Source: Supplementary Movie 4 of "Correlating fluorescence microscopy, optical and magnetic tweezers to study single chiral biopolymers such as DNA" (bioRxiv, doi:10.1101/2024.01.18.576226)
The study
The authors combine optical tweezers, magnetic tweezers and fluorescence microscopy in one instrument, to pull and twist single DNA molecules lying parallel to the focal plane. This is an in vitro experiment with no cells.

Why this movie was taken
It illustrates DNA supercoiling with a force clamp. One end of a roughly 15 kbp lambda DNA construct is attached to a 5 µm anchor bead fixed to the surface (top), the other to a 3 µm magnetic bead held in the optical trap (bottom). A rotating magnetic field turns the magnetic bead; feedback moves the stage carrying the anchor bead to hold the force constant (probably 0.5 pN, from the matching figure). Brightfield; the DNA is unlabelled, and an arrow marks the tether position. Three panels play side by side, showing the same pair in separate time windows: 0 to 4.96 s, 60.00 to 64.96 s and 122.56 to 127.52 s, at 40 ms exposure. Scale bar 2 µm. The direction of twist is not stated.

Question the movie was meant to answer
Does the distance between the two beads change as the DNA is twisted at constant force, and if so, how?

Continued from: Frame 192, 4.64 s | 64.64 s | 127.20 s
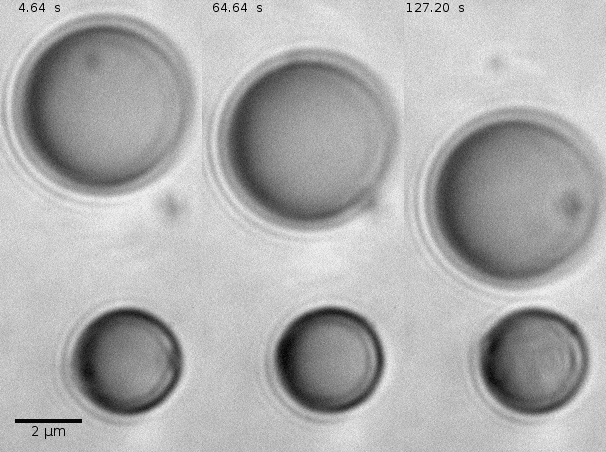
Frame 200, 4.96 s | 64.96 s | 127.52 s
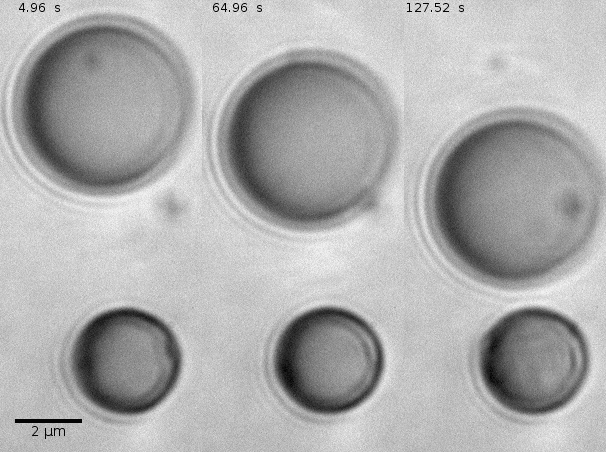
The magnetic bead completes about two-thirds of its 480 ms cycle in the first two windows, while the second DNA goes on shortening. The first bead shows rim marks 120 to 200 ms apart, but they differ in shape, as several features passing the rim within one turn would. The second bead passes through a darkened flank, an inner mark and a rim bulge, and ends at the view it had 480 ms before. About 2 turns/s remains the best reading, although precession or hidden turns are not excluded.

The second anchor bead moves in by about 12 nm more, making nearly 0.2 µm over the window at an even 39 nm/s, or about 19 nm per bead cycle. Buckled DNA at 0.5 pN would lose about 53 nm per stored turn, so net winding is probably slower than the bead's motion, unless the force is higher than assumed. The first tether has not changed measurably over ten cycles, as DNA below buckling should not. The third pair shows no turning and its gap has closed by only about 25 nm. The twist response therefore shows within the second window as well as between windows, where the gap falls from 3.7 to 2.9 to 1.0 µm: shortening consistent with supercoiling, of unknown handedness.

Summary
One DNA molecule of about 15 kbp links a trapped magnetic bead to an anchor bead. If neither strand is nicked and both are held at each end, turning the bead stores twist, and beyond a critical torque the helix should buckle into plectonemes. The force clamp converts that loss of extension into movement of the anchor bead.

From 0 to 4.96 s the magnetic bead cycles through the same views every 480 ms, about 2 turns/s if each cycle is a turn, while the gap stays near 3.7 µm to within about 5 nm. From 60.00 to 64.96 s the same cycle continues and the gap falls from about 2.9 to 2.7 µm: the anchor bead advances evenly at 39 nm/s, nearly 0.2 µm in total, with no jumps. From 122.56 to 127.52 s the magnetic bead shows no turning and the gap stays near 1.0 µm, closing by only about 25 nm.

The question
Yes. While the magnetic bead is driven at clamped force, the beads come closer, from 3.7 to 2.9 to 1.0 µm at the window starts. The shortening also appears directly within the second window, while the trapped bead stays in place. The first window shows no measurable change although its bead makes the same motion, so the response depends on twist already stored. The movie answers clearly that the distance falls, but only partly how: it shows no force readout, turn count or twist direction, and no plectonemes. Supercoiling is the best explanation, supported by the experiment's design.

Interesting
First, the DNA holds its length early, then shortens at a constant 39 nm/s, close to the later average of 30 nm/s. In other work extension falls linearly with turns once DNA has buckled (PMC5449586), so this could be a pre-buckling phase followed by steady plectoneme growth, with onset perhaps 30 to 40 s in. I am moderately confident; continuous extension-against-turns curves at several forces, in both directions, would test it, since underwound DNA melts at higher force.

Second, the second tether loses only about 19 nm per bead cycle, whereas buckled DNA at 0.5 pN loses about 53 nm per turn (PMC9802373). The 480 ms repeat is exact, and the authors' companion recording of a bead rotated without the clamp repeats at the same interval, so I am sure of the cycle; partial likenesses every 160 ms probably come from several marks on one bead. Why the loss is about a third of that expected is open: incomplete twist transfer, precession, local melting or a higher force. At 2 turns/s, full transfer for 60 s would have added about 125 turns and probably collapsed the tether, which favours incomplete transfer. Faster imaging of a marked bead alongside the field phase would resolve it.

Third, the short tether does not lengthen for 5 s once visible turning stops. It probably retains twist without a relaxing nick, although bead sticking is possible. Unwinding it, or adding a nicking enzyme, should restore length.

